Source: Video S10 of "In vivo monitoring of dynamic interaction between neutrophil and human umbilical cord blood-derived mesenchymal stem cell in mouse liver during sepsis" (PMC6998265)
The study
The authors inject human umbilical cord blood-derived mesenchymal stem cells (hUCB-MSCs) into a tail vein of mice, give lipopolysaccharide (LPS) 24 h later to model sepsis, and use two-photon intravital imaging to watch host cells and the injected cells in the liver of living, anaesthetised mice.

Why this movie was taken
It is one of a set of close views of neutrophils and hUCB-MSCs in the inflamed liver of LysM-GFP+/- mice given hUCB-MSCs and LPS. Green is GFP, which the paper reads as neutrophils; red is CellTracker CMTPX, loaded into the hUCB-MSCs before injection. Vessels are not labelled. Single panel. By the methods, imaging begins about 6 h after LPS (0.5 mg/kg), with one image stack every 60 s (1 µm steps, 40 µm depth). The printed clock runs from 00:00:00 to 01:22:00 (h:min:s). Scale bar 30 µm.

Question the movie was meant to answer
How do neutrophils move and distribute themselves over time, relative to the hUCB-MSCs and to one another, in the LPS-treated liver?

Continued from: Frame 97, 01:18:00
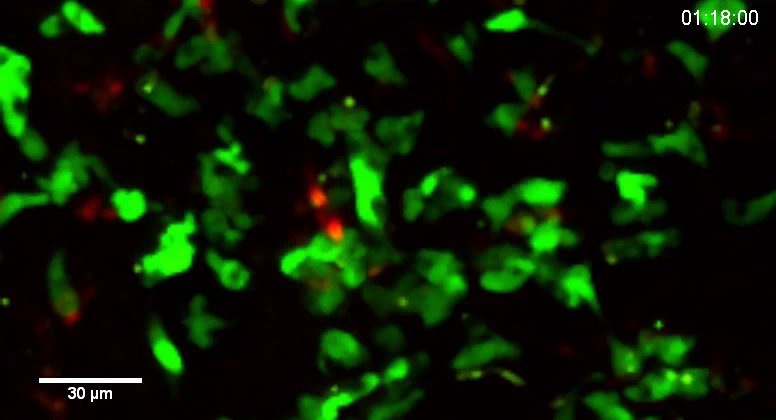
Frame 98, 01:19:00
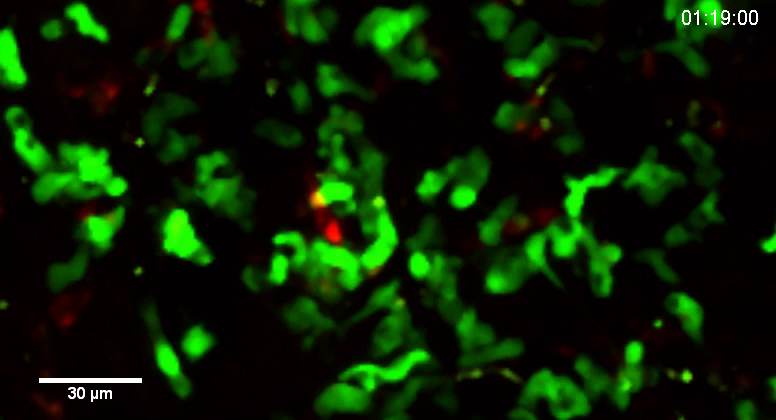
Neutrophils rearrange much more widely than in earlier one-minute steps, while the CMTPX bodies and small bright specks stay put, so tissue drift is not the cause. The pattern changes as much as these cells usually change in 3–4 min, so the sequence probably skips some time here; a brief speeding-up of many cells is less likely. I would not calculate speeds or match every cell across this step.

At the main hUCB-MSC, a bright curved neutrophil now reaches the aggregate margin, probably the cell that had stretched along the flank. This fits recruitment along that route, though it has not clearly merged. Another bright cell overlaps the MSC's opposite end. The aggregate itself opens into lobes, with a hooked cell on its far side, but remains at the same end.

The loose group beside it unravels into a chain of cells, more like traffic along a sinusoid than a second swarm. The second CMTPX-labelled body is largely uncovered again, with a dimmer neutrophil at one end and bright, branched cells nearby, so contact there still does not hold them.

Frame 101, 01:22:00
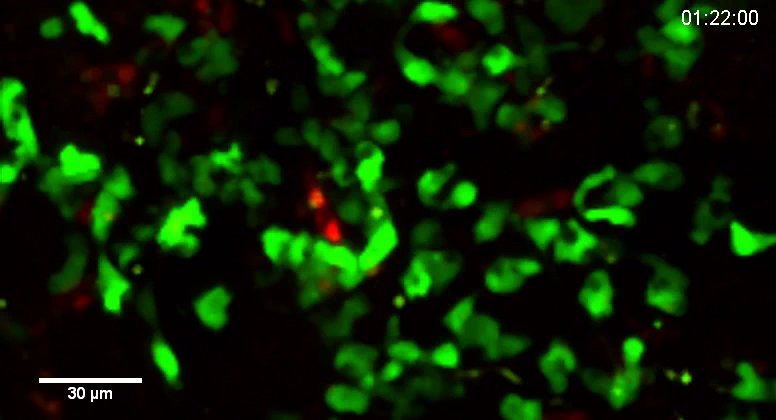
Neutrophils close up around the main hUCB-MSC again, so the aggregate lasts to the end of the movie. The curved flank cell stays against the margin and now looks continuous with it, strengthening the case for recruitment along that route. The hooked cell opposite folds and compacts by 81 min, completing a cup about 35–40 µm wide around the same end. The bright neutrophil on the MSC's other end leaves by 81 min, about 12 µm away. A local cue at one end, probably sustained partly by the clustered neutrophils, fits better than attraction to the whole MSC.

At a small CMTPX-positive fragment, one neutrophil crawls off at about 5 µm/min, while another extends a process from a nearby group and overlaps it by 82 min, suggesting a shared path or weak cue. This ordinary speed supports skipped time before 79 min. The second CMTPX body ends largely bare beside a curled neutrophil, so contact alone did not produce lasting clustering.

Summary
In the LPS-inflamed liver, neutrophils crawl through what are probably sinusoids, the followed ones mostly at about 4–7 µm/min and one near 14 µm/min, and gather at some sites more lastingly than at others. At 0 min they already form a clump at one end of the brightest hUCB-MSC, and they tighten it by 5 min. From then to 82 min the aggregate alternates between a core 20–25 µm across and a lobed or cup-shaped mass up to about 40 µm, as single cells join and leave. The MSC stays in place but changes: its labelled process inside the aggregate thins from the start, and between about 43 and 48 min its near end draws back 3–4 µm and the remaining thread breaks. Other gatherings are brief: one without a bright MSC at 30–32 min, which re-forms loosely near 42 min, and a branched column near the second CMTPX body at 68–72 min. That body is visited repeatedly but holds no lasting cluster. The area covered by GFP cells more than doubles, from about 7% to 17% of the field, so neutrophils probably kept accumulating. In other work, LTB4 made by clustered neutrophils sustains swarms [PMC7372224]; here the signal is unknown. About 2–3 min appear to be skipped just before 79 min.

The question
The movie answers this partly. It clearly shows neutrophils continually moving and redistributing, with a dynamic aggregate persisting at one end of one MSC (0, 37, 59, 69 and 82 min). Neutrophils also group and disperse away from bright MSCs (30–33 min), and contact with the second CMTPX body does not arrest them (18–24, 54–56 and 72–82 min). It does not show that the MSC attracts neutrophils: the cluster predates the first frame, only one bright body holds it, and vessels are unlabelled. In the authors' LPS-only movie (Video S2), a neutrophil clump about 15–25 µm across also stays at one place for some 25 min with no MSC given. A fixed local cue, reinforced by neutrophils, fits best; damage or vessel geometry remains possible.

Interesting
1. The aggregate persists at one end of the MSC despite rapid exchange, and stays around the remnant of its process after the body has pulled back. A damaged MSC end, a Kupffer cell or a partial vessel blockage could anchor it. I am confident of the persistence, not the cause. Vessel, Kupffer-cell and death labels, plus LTB4-receptor blockade, would test this.

2. The labelled area of the MSC process inside the aggregate falls by about four-fifths between 0 and 55 min, while CMTPX elsewhere stays as bright, so bleaching does not explain it. Other label fades only later, by about a fifth. Neutrophils might be stripping or engulfing the process, or the MSC may be retracting or dying. In the authors' Video S8 a neutrophil does appear to carry CMTPX-positive material through the tissue, but near this MSC I saw no departing cell carrying it. Confidence in the loss is fairly high, in its cause low. Single z-planes, a membrane-labelled MSC and a death label would help.

3. Some neutrophils draw out tethers of about 20 µm, and one leaves a separate dim piece behind (70–75 min). Slow rear detachment is likely, and at 2–5 min a rear stays fixed while its cell moves on; membrane shedding is less certain, since the piece could be another cell. Faster three-dimensional imaging with a membrane label, with and without integrin blockade, could distinguish them.

